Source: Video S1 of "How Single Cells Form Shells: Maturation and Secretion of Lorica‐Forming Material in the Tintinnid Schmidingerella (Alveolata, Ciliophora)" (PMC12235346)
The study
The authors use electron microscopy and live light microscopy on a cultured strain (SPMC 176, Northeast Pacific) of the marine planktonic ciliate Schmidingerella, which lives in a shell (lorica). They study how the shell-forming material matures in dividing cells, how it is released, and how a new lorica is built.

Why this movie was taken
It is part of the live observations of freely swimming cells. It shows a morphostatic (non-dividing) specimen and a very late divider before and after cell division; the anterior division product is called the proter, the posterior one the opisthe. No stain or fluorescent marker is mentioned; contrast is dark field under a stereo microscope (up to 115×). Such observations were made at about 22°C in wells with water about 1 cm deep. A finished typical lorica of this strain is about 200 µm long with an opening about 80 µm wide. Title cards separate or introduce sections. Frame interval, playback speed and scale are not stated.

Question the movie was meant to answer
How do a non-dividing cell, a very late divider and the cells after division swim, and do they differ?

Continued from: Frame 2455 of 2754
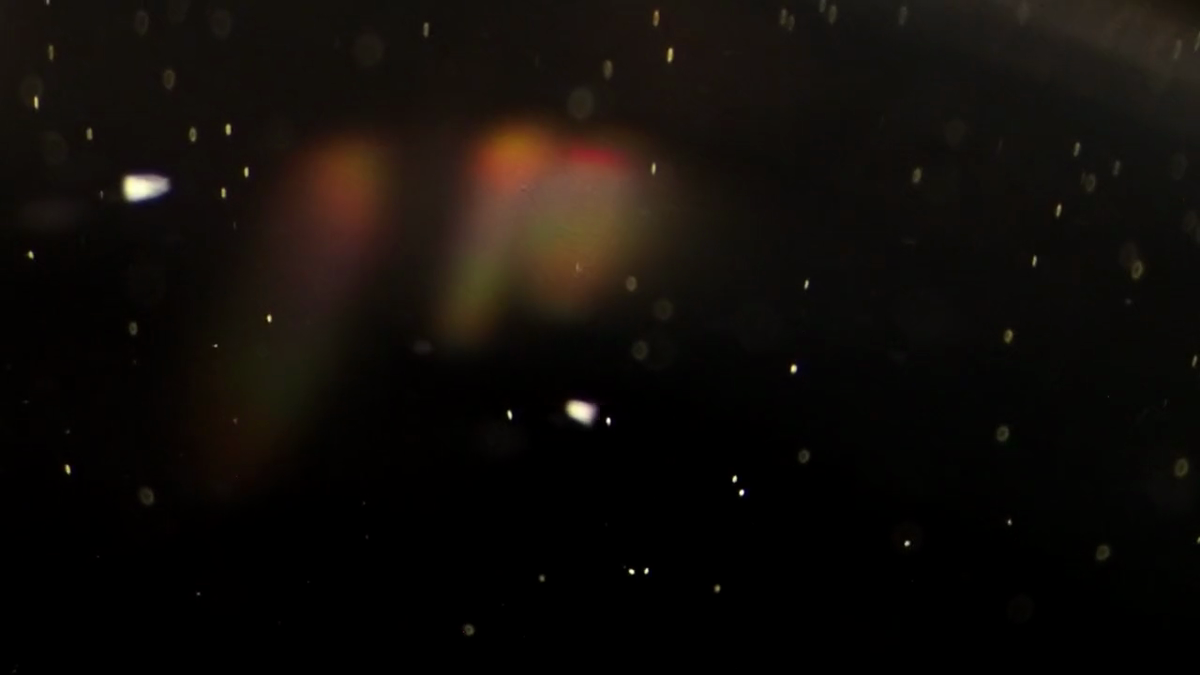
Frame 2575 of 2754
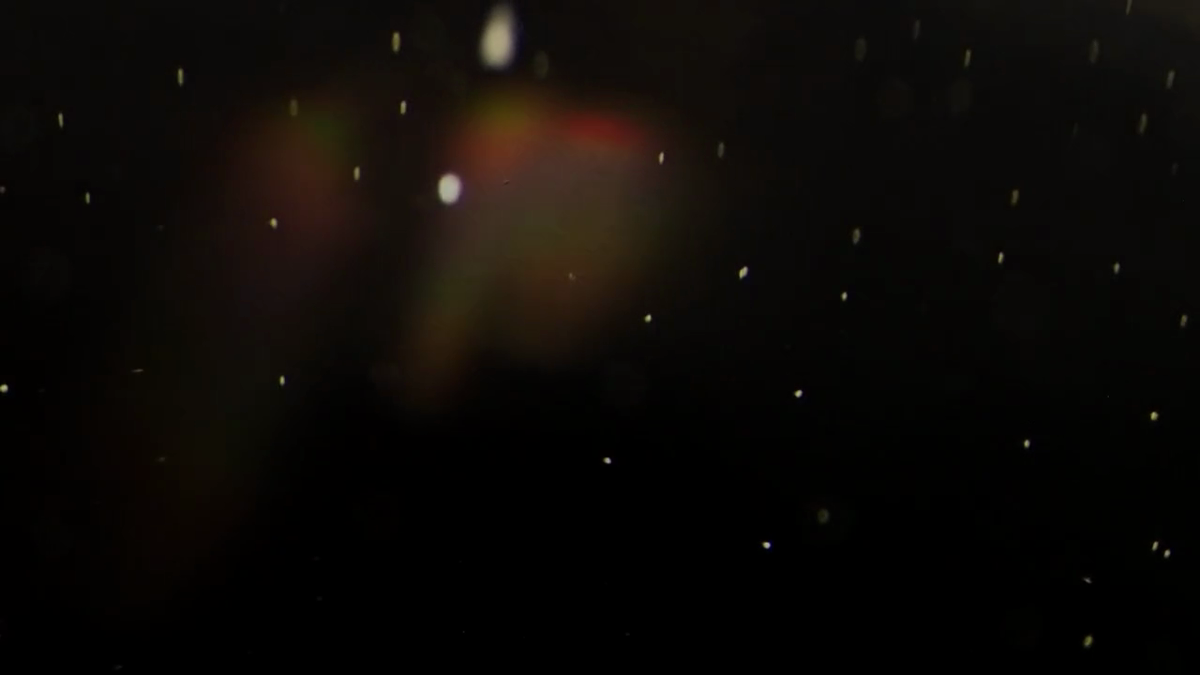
The two swimmers, probably opisthe and proter, now move independently, each under its own membranelles. The lorica-bearing opisthe runs opening-first for about three lorica lengths in 40 frames, briefly at the edge of the field, then turns and stays within roughly one lorica length while its axis swings widely. A lone cell can therefore also reorient nearly in place, which weakens my earlier inference that such turning came mainly from the pairing.

The naked proter swings back and forth with a regular rhythm, one cycle in about 35 to 40 frames, and gains only about one to two lorica lengths on two nearby particles in 100 frames. Such regularity fits a tight helix or small loops better than random zigzags. Perhaps its short body, without the long shell trailing behind, is more easily turned by uneven membranelle thrust, but motion in depth could hide progress. Their gap grows from about eleven to fifteen lorica lengths as they move apart, so shared flow alone cannot explain their motion.

After a fade to black, the latest view, with rearranged particles, starts another sequence. The tapered cell and the shorter, rounded one are less than three lorica lengths apart. The rounded cell may be the proter seen nearly end-on; no new lorica is evident.

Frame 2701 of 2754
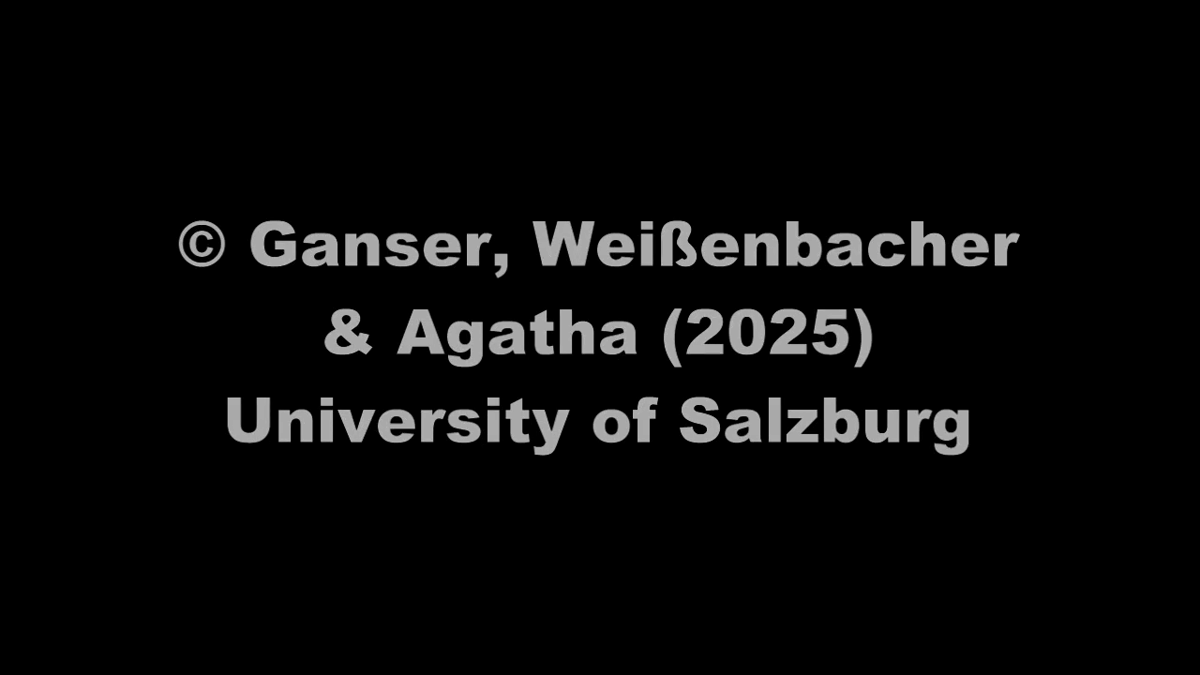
The opisthe meets the proter and backs away from it, swimming tail-first. It first runs opening-first for about 3.5 lorica lengths in 60 frames, until its opening almost touches the proter. It then retreats with the lorica's pointed end leading, covering about two lorica lengths in 15 frames, more than twice as fast as its approach, before the shell swings round and it moves opening-first on a new heading. Nearby particles hardly move meanwhile, so the cell itself reverses. The membranelles probably reversed or redirected their beat; the apically placed adoral zone of such ciliates is considered able to switch between forward and backward propulsion (PMC7384128). Backing off and setting out again resembles the avoidance response of Paramecium on meeting an obstacle (PMC4052044). The proter also darts about one lorica length the other way, broad end leading, which favours contact or a strong water disturbance as the trigger, although depth is unknown.

At closest approach, the proter's narrow end lines up with the lorica opening, resembling the joined pair, but the clear gaps before and after make this an overlap or near-contact. The rounded cell soon shows a short cone, supporting my reading of a proter seen end-on. It gains about three lorica lengths overall against nearly stationary particles, so the poor progress noted earlier is not constant. No new lorica is visible before the closing credit, so the recording shows independence after division but not shell rebuilding.

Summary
Schmidingerella swims with its adoral membranelles, which are not resolved here, at the lorica opening. The non-divider (73–301, then the same swim replayed to 541) travels opening-first, its lorica axis swinging about a fairly straight net course, probably a helix; it gains about 7.5 lorica lengths in 155 frames. The late divider (from about 606) also leads with the opening but circles repeatedly in one sense, one loop in about 85–90 frames and about three lorica lengths across. Its bright front mass and second dense region probably are proter and opisthe.

In the section on movement just before and after division (from about 1091, in several takes), the presumed proter projects from the opening and bends on a narrow waist. The pair turns over with little travel (to 1721), makes headway (about 1731–1843), then mostly reorients again. By about 1940 only a thin waist joins the daughters. A dark gap appears by 2146, the two touch or overlap again near 2181–2191, and they part for good from 2196. The opisthe swims off in the parental lorica; the proter swims without a visible shell. Near 2636 the opisthe meets the proter and backs away pointed end first. No new lorica is visible before the closing credit near 2701.

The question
The movie answers partly. The swimming differs in pattern: the non-divider held a net heading (146–256) before turning near the end of its run, the late divider circled within a few lorica lengths (606–1001), and the joined pair often turned nearly in place (1243–1721), although it could advance (1731–1843). After division both daughters swim freely (2196–2686). The opisthe largely resembles the non-divider, leading with its opening; the naked proter ranges from rhythmic swings with little gain (2456–2561) to steadier progress (2576–2681). Only one non-divider swim is shown, so individual variation cannot be judged. Absolute speeds cannot be given, because frame interval, playback speed and scale are unstated and depth is hidden. The lone opisthe also turned nearly in place, so that behaviour is not unique to dividers.

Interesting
First, the last connection acts like a flexible hinge, and the proter's broad end faces outward before separation (about 1936–2176). The gap that opens and then closes again suggests a strand too thin to see, in line with the dorsal cytoplasmic bond of very late dividers (PMC11853588). Opposed ciliary pulling may help break it, as has been proposed for Tetrahymena. The geometry is fairly clear, but the cause is a guess. High-speed imaging with slowed cilia, for example in viscous medium, could test whether separation is delayed.

Second, the pair turns mostly in one sense (1241–1721) whether the proter bends toward the leading side (before about 1450) or the trailing side (mostly after 1470). The opisthe may therefore dominate the torque. Confidence in the turning is good, but low in the cause, because rolling of the pair could mimic the change of side. Two-axis tracking with particle tracers could separate the daughters' thrusts.

Third, the opisthe retreats tail-first at more than twice its approach speed (2641–2656), shell and all, while the proter darts the other way. This looks like an avoidance response to contact and shows that a freshly divided cell can already reverse its propulsion. Confidence is good for the backward motion and moderate for the trigger, since it is one event and depth is hidden. Touching free-swimming opisthes and non-dividers with a fine probe under high-speed imaging would test it.

